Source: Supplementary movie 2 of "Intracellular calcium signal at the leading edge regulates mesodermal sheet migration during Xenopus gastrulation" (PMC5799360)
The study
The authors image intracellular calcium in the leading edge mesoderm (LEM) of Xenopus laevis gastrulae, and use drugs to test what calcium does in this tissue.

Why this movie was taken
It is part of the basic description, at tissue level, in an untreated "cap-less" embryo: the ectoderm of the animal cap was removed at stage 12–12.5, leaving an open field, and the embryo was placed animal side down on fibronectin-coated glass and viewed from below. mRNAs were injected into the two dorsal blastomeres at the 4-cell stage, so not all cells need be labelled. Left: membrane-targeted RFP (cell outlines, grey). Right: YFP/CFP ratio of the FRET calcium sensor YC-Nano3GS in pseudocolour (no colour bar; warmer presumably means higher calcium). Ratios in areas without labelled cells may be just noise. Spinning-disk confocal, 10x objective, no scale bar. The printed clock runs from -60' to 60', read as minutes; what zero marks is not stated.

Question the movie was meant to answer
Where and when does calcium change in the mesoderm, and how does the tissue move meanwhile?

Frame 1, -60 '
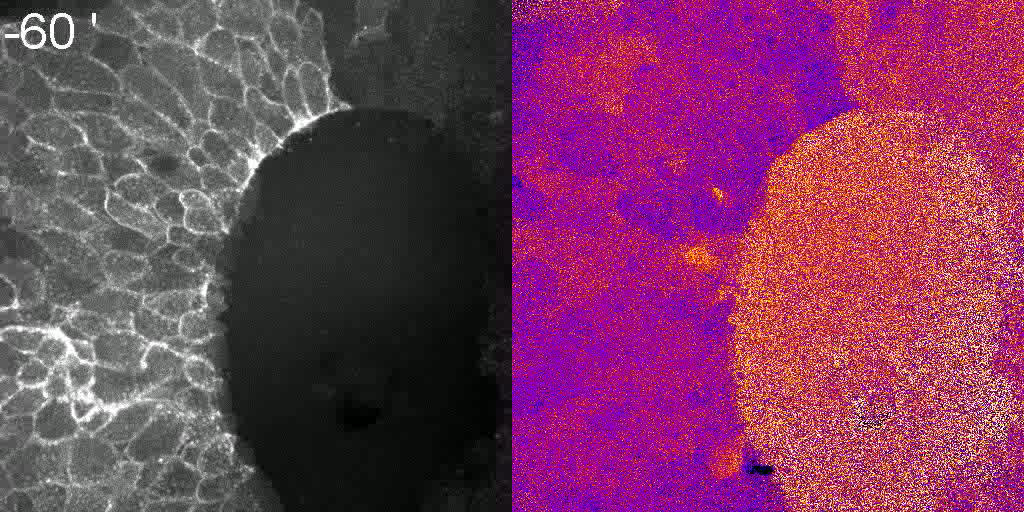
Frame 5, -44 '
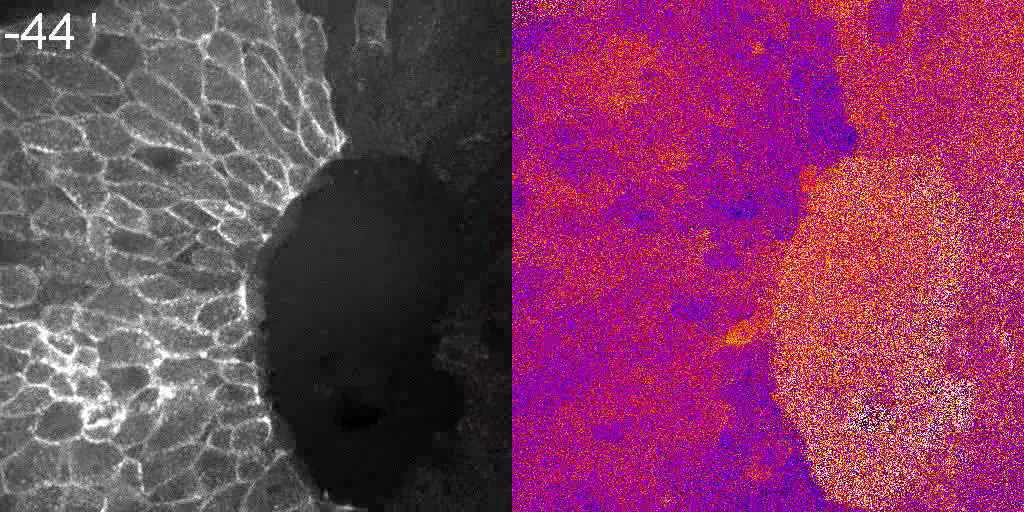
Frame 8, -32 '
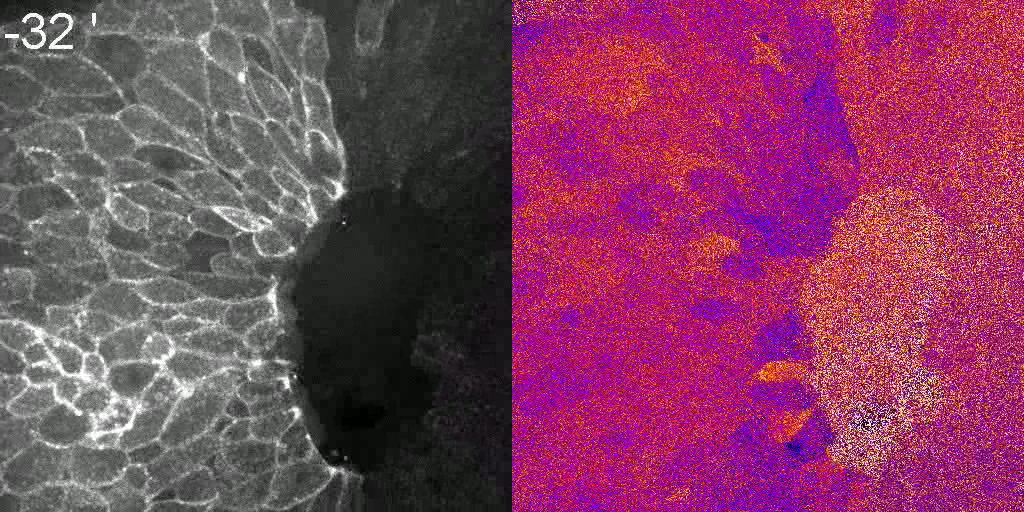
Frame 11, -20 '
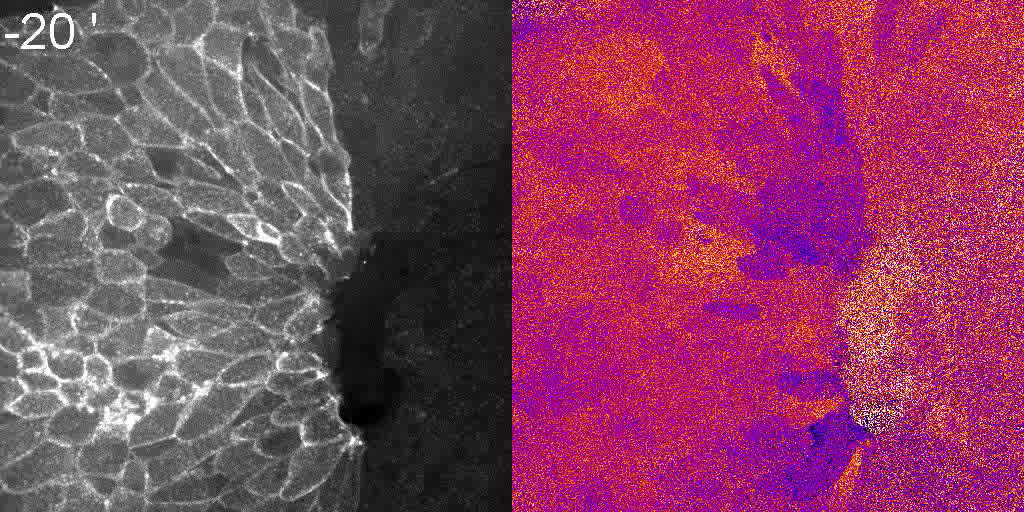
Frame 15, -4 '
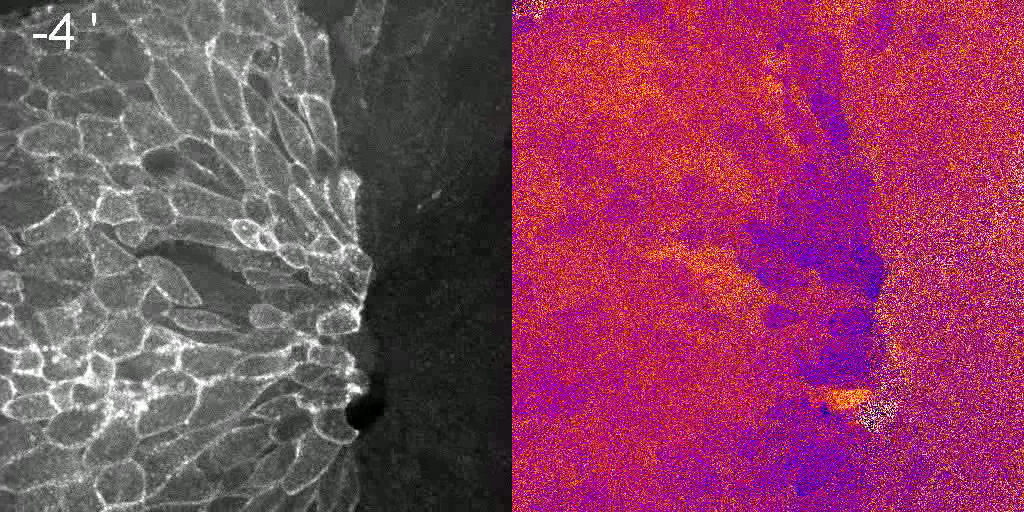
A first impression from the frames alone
Within one embryo, calcium rises track the part of the margin that is still open. Clear rises sit beside the remaining gap. They occur along the upper and middle front at -60 to -52, at lower sites by -32 to -20, near the shrinking upper end of the gap at -16, and around the last hole at -8 to 0. The upper front already touches unlabelled mesoderm and shows no comparably bright rises. Because closed and open stretches coexist in time, simple ageing or bleaching explains this less well than it explains the global quiet after 4 minutes. Inference: free edge, protrusion or traction may locally license the rises. Regional differences in cell state or sensor level remain possible, and the rise at 56 beside the closed front is an exception.

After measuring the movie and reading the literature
Calcium flashes stay along the still-open tissue edge
In one frog gastrula, all 21 bright calcium flashes counted in the first hour lay along the stretch of mesoderm still facing the gap and none along the stretch touching other mesoderm, but most of that quiet stretch was never seen to be a front, so whether contact silences cells is untested.

The test that matters most did not succeed. If contact silences leader cells, margin covered during the movie should lose its flashes. There, no event was seen, but only 1.7 were expected (p=0.13). No other opened movie has a margin partly open and partly abutted, so the contrast rests on one embryo.

What is seen is clear. As the mesodermal mantle closes over a gap, single cells near the front flash with calcium. All 21 strong detections in frames 1-16 lay where the margin still faced the gap, against 12.6 expected by length; the looser set gave 29 of 30. After merging repeats, 18 of 18 remain on open margin (p=0.0002; p=0.03 to 0.05 for rows 115-430). Artificial bright transients in the abutted upper margin were recovered at 67-100% in those frames; dim ones mostly were not, and after about frame 19 that margin cannot be judged.

Several measurements weaken the interpretation. Much of the abutted line is the side border of the labelled clone, partly carried down by tissue flow (4-8 px per frame, against 4-21 for the contact point). Its cells need not be first-row cells. One rise sits almost at the contact in frame 12, and two appear after closure, in frames 30-31. Persistent, weaker warm patches lie behind the abutted margin. The file labelled Suppl. movie 4 has an open edge but no margin transients in 23 frames; it may be mislabelled, which I could not verify. The 'last hole' coincides with a dark spot present from frame 1.

First-row, free-edge status remains the best reading (about 60%); contact as the switch is about 35% and untested. Events per open length were 4.6, 2.6 and 4.1 per 1000 px-frames, too few to exclude a halving. Suppl. movie 3, open throughout, keeps flashing to 88 minutes (122 detections). Sparse transients persist under cytochalasin (11 detections).

The paper already carries the main points. Figure 2, from this embryo, shows first-row preference and loss at closure in 15 embryos. Its Discussion suggests touching another cell mass stops the transients. Related work shows migration stopping on mesendoderm collision and more calcium flashes when unlike tissues meet. What is left is the split within one margin and the count per open length.

Re-counting the 15 embryos per open length, without the clone border, would test local silencing; following cells through contact every 15-30 seconds would test cause.

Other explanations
1) Clone-border geometry (about 40% as main cause of the contrast; overlaps with the above). FOR: the upper abutted line at frame 1 is the side border between labelled and dim or unlabelled mesoderm of the same ring, so its cells are not first-row cells. Contact moves 4-21 px/frame while tissue drifts 4-8 px/frame, so part of the line is old border carried down; points at y 50 and 90 in frame 1 stay above the contact. The contrast would then restate Fig. 2b. AGAINST: contact outruns tissue in 11 of the 13 intervals from frame 3. 
2) Fixed regional difference or sensor level (about 20%). FOR: rows above 128 have no strong event in any frame; label there falls later. AGAINST: rows 128-320 gave 8 events open, 0 covered, but time is confounded and late sensitivity poor. 
3) Global ageing or bleaching (about 10%). FOR: background ratio warms and few events follow frame 16; a twofold decline per open length cannot be excluded. AGAINST: active and silent stretches coexist; Suppl. movie 3. 
4) Noise or display artefact (under 5%): events are cell-shaped and change between frames. 
5) Passive tension at the gap rim: not excluded. 
6) First-row cells leave the margin: flow tracks put some firing cells 60-97 px behind it later, so loss of first-row position, rather than contact, could silence them.

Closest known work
PMC5799360 (opened; the source, nearest): same embryo, first-row preference, loss at closure and contact hypothesis; what is left as new is only the within-margin split in one embryo and the count per open length. PMC7567069 (opened, excerpts): Xenopus mesendoderm closure, migration stops at collision, lamellipodia retract on contact, Rac1-linked; no calcium passage appeared in the excerpts. PMC2814847 (opened, excerpts): contact of chordamesoderm with a different tissue raises calcium flashes, homogeneous contact rarely does; opposite sign for unlike tissues. PMC8553573 and PMC11360141: search listing only, not opened.

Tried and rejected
Row-band before/after comparison (8 open, 0 covered in rows 128-320): not used as proof because of poor late sensitivity and timing. Noise-texture map to segment the gap: uninformative at the scale chosen. Automatic margin includes some dim neighbouring cells and has local errors (y about 90 in frames 10-12; y 20-60 in frames 29-31), so lengths are approximate. The Suppl. movie 4 file does not match its label (20x, wave-like): it looks like a quiet 10x explant with a minutes clock and its one detection is deep, not at the margin. I suspect a swap with the BAPTA movie but could not verify it, so it is reported as a possible counter-example.

